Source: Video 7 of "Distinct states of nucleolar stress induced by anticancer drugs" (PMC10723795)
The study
The authors test how anticancer drugs affect the nucleolus, the nuclear compartment where ribosomes are made, in cultured human cells, using fixed-cell imaging, live imaging and photobleaching.

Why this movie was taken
It follows a nucleolar protein live after adding flavopiridol (10 µM), an ATP-competitive inhibitor of many cyclin-dependent kinases (CDKs). The cell is a human RPE1 cell (hTERT-immortalised, not cancer-derived) in which one endogenous copy of NPM1 (nucleophosmin) is tagged with monomeric eGFP. In untreated cells NPM1 occupies the granular component of the nucleolus, with a further pool in the nucleoplasm. Left panel: NPM1-GFP fluorescence in greyscale. Right panel: the same field, GFP in green over phase contrast in grey. Imaged by spinning disk confocal, 60x, as Z-stacks; the methods describe maximum intensity projection for live imaging. The printed clock gives minutes after drug addition, from 0 to 306 min; the interval between images is not stated. Many file frames are duplicates. Scale bar 10 µm.

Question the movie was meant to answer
Does the distribution of NPM1-GFP in the nucleus change after flavopiridol is added, and if so how and when?

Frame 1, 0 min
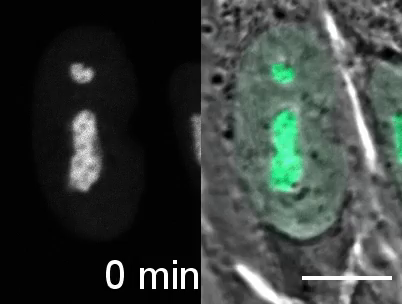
This RPE1 nucleus is in its starting state, with its ribosome factories intact. NPM1-GFP is concentrated in two compact nucleoli, one small and one elongated and about 9 µm long, while a much dimmer pool fills the nucleoplasm and outlines the nucleus. The waist in the long nucleolus suggests that two nucleoli have fused. Small dim spots within the NPM1 signal probably mark the fibrillar centres and dense fibrillar component, which exclude NPM1, although the projection partly fills them in.

From other work, RNA polymerase I transcribes rDNA at the border of those inner units, and the new pre-rRNA is processed as it moves outward into the granular component. There, NPM1 pentamers bind rRNA and arginine-rich proteins through many weak contacts, forming a condensate that exchanges molecules with the nucleoplasm. The layered nucleolus therefore depends on continuing rRNA synthesis and processing, and on the phosphorylation state of its proteins.

Flavopiridol blocks many CDKs, including CDK9, which RNA polymerase II needs for productive elongation. The experiment asks whether the granular component holds together without this kinase activity. At 0 min no drug effect is evident, and the sharp contrast between nucleoli and nucleoplasm is the baseline for judging any release of NPM1.

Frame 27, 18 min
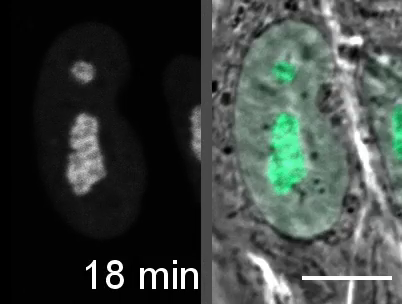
The granular component is starting to loosen, although most NPM1 is still held in the two nucleoli. The nucleoli change shape little in the first 6 min. From about 9 to 12 min, dark gaps begin to cross the long nucleolus, and by 18 min it looks banded, broader and ragged at the edge, with its waist less distinct. The small nucleolus dims and becomes rounder. Bleaching could contribute to the dimming but would not open gaps.

Such a quick onset fits loss of phosphorylation, since phosphatases can strip sites within minutes of kinase block, better than depletion of stable proteins. Probably the inner transcription and processing units are disengaging from the granular component, or the supply of new pre-rRNA to it is falling; NPM1 alone cannot separate these.

Some NPM1 is already leaving: the nucleoplasmic pool rises by about 12% while the nucleolar signal above it falls by about 10%. Bleaching cannot make the nucleoplasm brighter, so release begins together with the loosening, although the pool is still very dim. The neighbouring cell's partly visible nucleolus remains compact.

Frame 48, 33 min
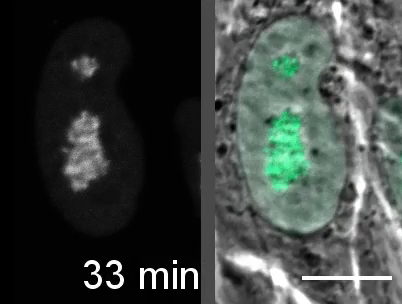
The granular component keeps losing cohesion, now mostly at its surface. Between 18 and 33 min the long nucleolus becomes notched and frayed, with a small spur of NPM1 projecting from one side by 27 min, while its dark bands persist. The small nucleolus keeps a fairly smooth outline until 24 min but already has a dim centre; by 33 min it is a lobed cluster, so its earlier rounding did not last. The change is gradual, and both nucleoli stay in place.

A liquid-like droplet normally minimises its surface, so this roughening suggests the forces holding NPM1 together are weakening, or that NPM1 is following an underlying scaffold, probably rDNA with residual pre-rRNA, as it loosens. In other work, selective RNA polymerase I inhibition makes nucleoli shrink and round up with caps, whereas inhibiting CDK9 disturbs pre-rRNA processing and nucleoli disintegrate [PMC8293466]; this cell resembles the second response.

The nucleoplasmic NPM1 is slightly brighter, consistent with modest release, but most remains nucleolar. The nuclear outline stays intact, arguing against general nuclear breakdown.

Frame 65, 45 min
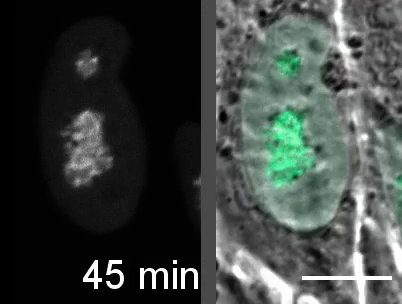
The granular component goes on loosening, slowly and without a new step: the NPM1 domain is widening and breaking up from within while staying in place. The long nucleolus is now about 5 µm across, against about 4 µm at the start, with no gain in length. The regular dark bands seen at 33 min give way by 42 to 45 min to a finer, mottled texture, and small NPM1 clumps along one flank become partly separated from the main mass. The small nucleolus is dimmer and patchier, its NPM1 now lying around darker gaps.

The main mass neither rounds up nor scatters, so NPM1 probably still has binding partners there, such as residual pre-rRNA and ribosomal proteins, arranged along a loosening rDNA scaffold. This favours the scaffold idea over simple dissolution, in which the mass should shrink smoothly as NPM1 leaves.

Release is slow but continuing. The nucleoplasmic pool gains only a few percent over these 12 min, to about 1.2 times its starting level, while the nucleoli have lost about a quarter of their signal above the nucleoplasm since 0 min. Bleaching or thinning could account for part of that loss.

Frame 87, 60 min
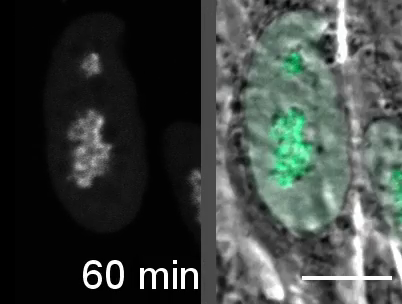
The NPM1 domain is drawing in and becoming knotted, still without scattering. Between 45 and 60 min the fine mottling of the long nucleolus coarsens into bright knots around darker gaps, and by 57 min a dense NPM1 ridge lines one flank, beside a rounded patch of nucleoplasm that is poor in NPM1. The nucleolus narrows slightly but keeps its length. A thin spur is most extended at 48 min and mostly gone by 54 min, and the flank clumps no longer stand apart, so these partial separations were not lasting fragmentation. The small nucleolus also contracts slightly into a few lobes.

Narrowing without shortening or rounding suggests that NPM1 is being lost or drawn in from the periphery while the rest stays bound along an elongated framework, probably rDNA with residual pre-rRNA. In other work, DRB-treated cells unravel rDNA into beaded necklaces; these knots could be an early stage of that, but NPM1 does not mark rDNA directly.

The nucleoplasmic pool keeps rising slowly, to about 1.2 times its start, and the nucleoli have lost about a third of their signal above it, so NPM1 is leaving as the domain contracts. The neighbouring nucleus, now further into view, has a similarly lumpy nucleolus, suggesting a shared drug response.

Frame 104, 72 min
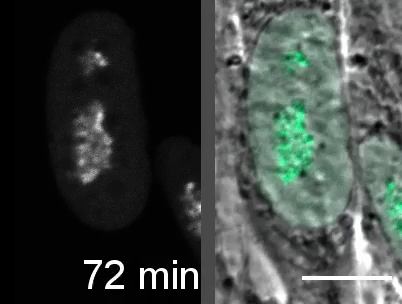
The NPM1 scaffold is being slowly eroded in place, and the small nucleolus is losing its form faster than the large one. Its compact lobes at 60 min become lopsided by 69 to 72 min, with one bright clump beside a faint, diffuse remainder. NPM1 binding therefore seems to be failing unevenly, perhaps because the small nucleolus has less rRNA to hold it, though rotation in the projection could contribute.

The long nucleolus keeps its length and ragged margin. Its bright ridge along one flank and the knot at its far end persist while the material between them fades into grains, so binding is uneven within it too. The neighbour's nucleolus also separates into grains, strengthening the case for a shared drug response.

Several rounded NPM1-poor patches now lie around both nucleoli, one of them in the notch beside the bright ridge. They may be nuclear speckles, which enlarge and round up when transcription is inhibited [PMC9221825], though they are unlabelled. A small phase-dark body beside the long nucleolus was already there at 0 min, so the drug did not create it.

Nucleoplasmic NPM1 goes on rising, to nearly 1.3 times its start, and the nucleoli keep about 60% of their original signal above it.

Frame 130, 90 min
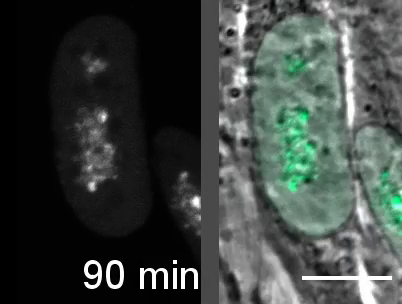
The granular component is thinning into an open mesh, as NPM1 is lost from between sites that still hold it. Through about 81 min the long nucleolus is mostly a continuous granular mass. By 87 to 90 min, faint strands and small bright foci surround dark gaps, with the brightest foci near its two ends. It still spans about 9 µm, so the framework persists while its filling thins. This supports NPM1 following residual pre-rRNA along an extended rDNA scaffold, though the scaffold itself is unlabelled.

The small nucleolus keeps one bright clump until about 84 min, then fades to a dim, patchy remnant. Bleaching alone should not open gaps or leave selected foci bright, so uneven loss of binding is more likely. The neighbour's nucleolus also spreads into scattered grains around one very bright focus, so NPM1 retention is uneven there too.

Release has sped up. Nucleoplasmic NPM1 climbs from about 1.3 to 1.4 times its starting level in these 18 min, while the nucleolar signal above it drops to about half of the original. The opening gaps and the brighter nucleoplasm are therefore probably two sides of one process: NPM1 unbinding from the granular component and diffusing away.

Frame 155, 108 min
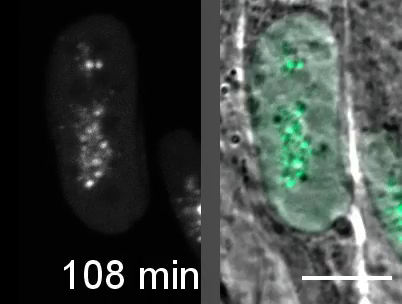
The remaining NPM1 is gathering into separate beads, so the open mesh is becoming a string of small foci. In the long nucleolus, strands still link much of the mass through about 102 min. By 105 to 108 min a dozen or so compact foci, mostly under 1 µm, stand out over nearly the same 9 µm length, with a thinner haze of NPM1 between them. The small nucleolus changes earlier: one focus stands out by 99 min, and two bright foci about 1 µm apart remain beside a faint remnant by 108 min.

These two foci are brighter than the patchy remnant at 90 min, so its fading was not a steady decline. Loss of NPM1 from the gaps cannot by itself explain this; some NPM1 probably condensed locally around persisting binding sites, though movement within the projection could add to it. The beads now more closely resemble the necklaces described after DRB, but whether they follow rDNA remains untested here.

Local condensation and release go on together. Nucleoplasmic NPM1 rises to nearly 1.5 times its start, and a few faint NPM1 grains now lie outside the two nucleoli.

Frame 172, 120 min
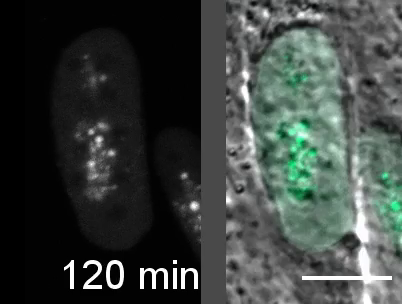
The granular component is now mostly beads, and NPM1 continues to leave it for the nucleoplasm. The nucleoplasmic pool reaches about 1.5 times its starting level, while the two remnants keep little more than a third of their original signal above it. In other work, the related inhibitor DRB also fragments nucleoli and lowers their NPM1 content [PMC3819286].

The bead pattern itself shifts quickly. In the small nucleolus, the paired foci stay distinct through 114 min, then fade by 117 to 120 min to one weak focus and a haze. In the long nucleolus, the bright bead at the end farther from the small nucleolus dims and that end becomes a faint, streaky patch, while beads in the middle stand out. The array keeps its length. The whole nucleus also moves by more than 1 µm at about this time, so a change in the depth being imaged probably explains much of this; NPM1 moving between weak binding sites could look the same.

The neighbour's NPM1 is now in separate round foci, which stay bright while this cell's pair fades, so beading is shared and the fading is not general bleaching.

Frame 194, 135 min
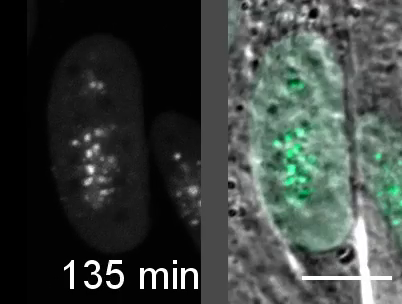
The remaining NPM1 is held in discrete, rounded beads, and the faint material between them keeps thinning. The long nucleolus resolves by 126 to 132 min into roughly eight to ten prominent beads with little NPM1 linking them, spread over 8 to 9 µm. Each bead is probably a small condensate on a persisting binding site. Their failure to merge into one drop fits tethering to an extended scaffold, presumably rDNA with residual pre-rRNA, although neither is labelled.

The small nucleolus's paired foci are sharp again at 123 min in nearly the same place and stay bright through 132 min, so the two condensates persisted through their fading at 120 min. At 135 min the pair dims once more, just as the far end of the long nucleolus turns streaky. Both remnants blurring together within 3 min suggests a shift in focus or projection depth more than NPM1 exchange.

Nucleoplasmic NPM1 still rises slowly, to about 1.6 times its start, while the beads themselves hold their signal over this interval.

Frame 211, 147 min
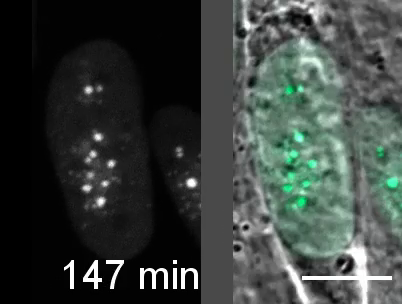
The NPM1 beads are now stable in place, and there is no clear new step in disassembly. Two arrangements alternate in the long nucleolus: the crowded, streaky set of 135 min returns at 144 min, while a sparser set of about eight round beads appears at 138 min, largely persists at 141 min and returns at 147 min. Condensates are unlikely to dissolve and re-form at the same sites every few minutes, so different depths of one persistent array are probably being captured. The sparse look at 147 min should therefore not be read as bead loss or shortening.

The small nucleolus's paired foci also blur at 141 min and recover. Separate beads that keep their places without merging still fit tethering, probably to rDNA with residual pre-rRNA. Faint grains around them suggest weaker binding sites.

The beads' total signal holds steady over these 12 min, at somewhat over a third of what the nucleoli held at the start, and nucleoplasmic NPM1 creeps up only slightly, to about 1.65 times its start. Most of the easily released NPM1 has probably already gone, leaving a more firmly held fraction.

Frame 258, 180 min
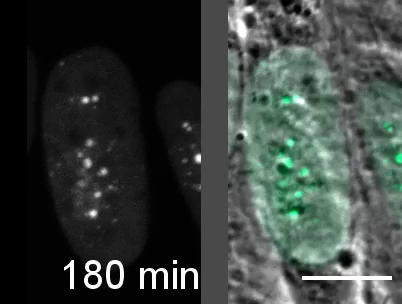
The NPM1 remnant keeps its bead array but is losing the fainter NPM1 around the beads. Individual beads keep their order over about 8 µm without merging between 147 and 180 min, so whatever tethers them survives three hours of CDK inhibition. Meanwhile the area they and their haze cover shrinks by about a third, as does their signal above the nucleoplasm, and nucleoplasmic NPM1 rises to about 1.75 times its start. The brightest beads stay bright, so the loss comes mainly from weaker sites between them.

In the long nucleolus the crowded set reappears at 156 to 162 min and the sparser round beads return by 168 min, again fitting one array sampled at different depths. The small nucleolus's pair fades at 165 to 171 min, while the long array is sharp, and recovers by 177 min, so the two remnants probably lie at different heights.

Small NPM1 grains away from the array become more numerous, reaching about ten, with some near the nuclear edge. They may be released pre-rRNA particles or new small condensates. Phase-dark bodies now sit against several beads; they might be condensed chromatin or cytoplasm lying over the nucleus.

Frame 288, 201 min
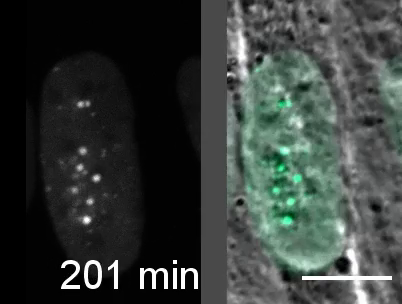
The remnant granular component persists as a tethered array of round NPM1 beads, and release into the nucleoplasm has levelled off. At 183 min the long array looks crowded. By 186 min the middle cluster shows two close beads, and from 189 min a single round bead lies there. Six main beads then hold their order through 201 min, over nearly 8 µm, with fewer grains between them.

A persistence of about 12 min could hint at consolidation, by close neighbours coalescing or small grains feeding larger beads as in ripening condensates. However, the 180 min pattern already matches this sparse set closely and no fusion is resolved, so a steadier imaging depth is the more likely reason.

The beads' roundness suggests NPM1 still behaves as a cohesive condensate locally, while their separation still fits tethering to an extended scaffold, probably rDNA. The small nucleolus keeps its paired foci, although they are somewhat dimmer. The nucleoplasmic pool stays near 1.8 times its starting level, so exchange between beads and nucleoplasm may be approaching balance. The neighbour's beads leave view, so they cannot test consolidation.

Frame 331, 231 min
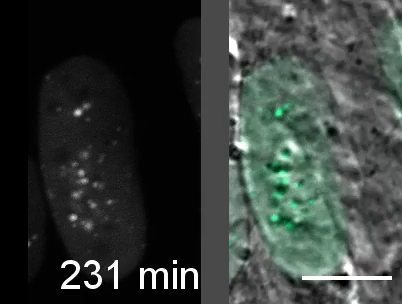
The NPM1 remnant is still a dispersed bead array, slowly losing NPM1. Additional small beads and grains are visible among the main ones by 204 to 210 min. At 213 min, when the beads are sharp, more than six are present; the six-bead pattern of 201 min returns at 216 min, and by 231 min there are about ten beads, mostly small and dimmer, over about 8 µm. Such returns fit several depths of one array, although some beads may since have split or lost NPM1.

The small nucleolus's two foci appear as one at 204 to 210 min, then separate again along a tilted axis by 225 min. They probably overlapped in projection without fusing, so the pair can turn while staying linked.

Small NPM1 grains away from the array are at their most numerous, about fifteen or more, so some NPM1 is held in minor sites through the nucleus. Phase-dark bodies still lie among the beads, including a round one at the array's end nearest the small nucleolus; their identity remains unknown. The nucleoplasmic pool is level at nearly 1.8 times its start, and the smooth nuclear outline argues against cell death.

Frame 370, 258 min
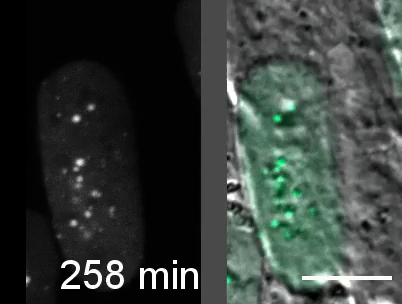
The NPM1 remnant stays a tethered bead array, but the small nucleolus's two condensates are moving apart. They nearly touch at 231 min, stand clearly separate by 249 min and lie about 2 µm apart at 258 min, when the weaker focus is also rounder. Turning in the projection could contribute, but any link between them is probably extensible, perhaps loosening rDNA chromatin with residual pre-rRNA; the linker is unlabelled.

The long array keeps its bead order and its length of about 8 µm, so its framework has not collapsed. The bead nearest the small nucleolus brightens at 258 min, which could be NPM1 redistribution or depth.

Between 249 and 258 min, a phase-dark body with a bright cap shifts almost 4 µm from the nuclear pole to the small pair without dragging it, so it probably belongs to cytoplasm over the nucleus. The similar round body noted at 231 min may therefore not be nucleolar material. Nucleoplasmic NPM1 shows no clear rise.

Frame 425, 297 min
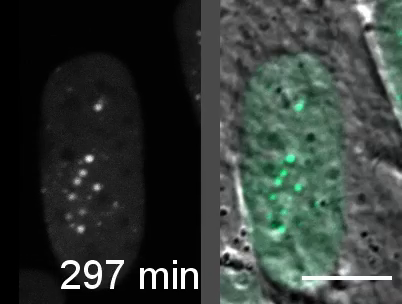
The long nucleolus's NPM1 remains a tethered bead array, with no new disassembly step. Its beads keep their order over nearly 8 µm, and the round beads at 297 min recur at similar places from 282 min, after a different depth is seen at 276 min.

The small nucleolus's pair is widest, at about 2.2 µm, near 264 min. It has closed to about 1.7 µm by 276 min and to under 1 µm by 288 min, and from 291 min it is one bright bead with a faint shoulder. The separation was therefore reversible, which fits chromatin motion, an elastic link or turning better than progressive loosening; fusion is not resolved.

The capped phase body travels steadily past the array, roughly 13 µm in 39 min, without dragging any bead, which strengthens the view that it lies outside the nucleus.

Nucleoplasmic NPM1 edges up again, from about 1.75 to 1.84 times its start, as the beads dim slightly. The rounded NPM1-poor patches, first clear at about an hour, persist within it. They may be speckles, which round up after transcription inhibition [PMC9221825]. A neighbour's NPM1 is also in separate beads.

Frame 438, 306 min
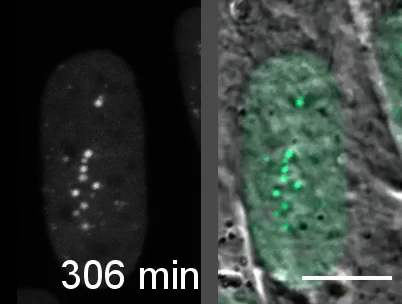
At five hours, the NPM1 remnant is still a tethered bead array, with no new disassembly step. The long nucleolus's beads keep their order over about 8 µm. From 300 min a small bead shows between the first two nearest the small nucleolus, and by 306 min this end forms a close, nearly straight row without merging. That resembles the rDNA necklaces described after DRB, though rDNA is unlabelled here. The small nucleolus remains one bead with a faint shoulder. The capped phase body moves on to the far nuclear pole without disturbing the beads, as expected if it is cytoplasmic.

Overall, CDK inhibition loosened the granular component within about 10 to 20 min and reduced it to beads by about two hours. The beads and nearby grains cover only about a quarter of the original nucleolar area and hold about a sixth of its signal above the nucleoplasm, while the nucleoplasmic pool is at its brightest, nearly 1.9 times its starting level. Most NPM1 has therefore probably left the nucleoli for the nucleoplasm, mainly during the first three hours.

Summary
The granular component is a condensate in which NPM1 binds pre-rRNA and ribosomal proteins; it depends on continuing rRNA production and, in other work, on CDK9, whose inhibition disturbs pre-rRNA processing and makes nucleoli disintegrate [PMC8293466]. At 0 min NPM1 fills two compact nucleoli. After flavopiridol it loosens within about 10 to 20 min, and by 60 min the long nucleolus is ragged and knotted but still in place. It opens into a mesh near 90 min and into separate beads by 105 to 120 min. The beads then persist to 306 min along roughly 8 µm; many later changes in bead number were probably imaging depth.

NPM1 leaves the nucleoli throughout. The nucleoplasmic pool rises from the first minutes, to about 1.2 times its start at 60 min, 1.55 at 120 min and 1.75 at 180 min, then nearly levels and ends near 1.9. The nucleolar signal above it halves by about 90 min and ends near a sixth. Probably CDK inhibition weakens NPM1's binding, so most of it disperses while a remnant stays on a scaffold. The nuclear outline stays smooth, without signs of death.

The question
Yes, the distribution changes: NPM1 goes from two compact nucleoli to small beads plus a brighter nucleoplasmic pool. Compare 0 min, 60 min (ragged), 120 min (beaded) and 306 min (sparse beads). Loosening and release both start by about 9 to 18 min, release is fastest between about 70 and 110 min apart from the first minutes, and beading is established by about two hours.

It answers only partly how much NPM1 is released. The pool brightens despite any bleaching, but a projection does not conserve total signal and display scaling is unstated. In the same study's NPM1 movie with the RNA polymerase I inhibitor CX-5461, the nucleoplasm also brightens early, yet the nucleoli contract and round up; the unravelling into beads, more than the brighter pool, sets flavopiridol apart. Neighbours also bead, but there is no untreated control, and flavopiridol's breadth leaves the responsible kinase unidentified.

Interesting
1. Beads keep their order for about three hours without collapsing into one drop, and at 306 min several form a row. They could be tethered to unravelled rDNA: in the study's UBF movie with the same drug, UBF opens into beaded strings by about 90 min and stays so. Confidence is moderate for tethering and low for rDNA within these beads, since UBF strings there carry more and finer spots. Test by imaging NPM1 and UBF together, and bleach single beads to measure exchange.

2. The small nucleolus's two beads separate to about 2.2 µm by 264 min and come within 1 µm by 288 min. This could reflect an elastic chromatin link between rDNA segments. Confidence is low, because turning in projection could mimic it. Test with fast 3D tracking alongside labelled rDNA.

3. Faint NPM1 grains away from the array appear by about 108 min and are most numerous, about fifteen, near 230 min, some at the nuclear edge. They could be released pre-rRNA particles, newly formed small condensates or detached rDNA. Confidence is high that they exist and low on identity. Test with pre-rRNA FISH, other granular-component markers, and drug washout to see whether they rejoin nucleoli.

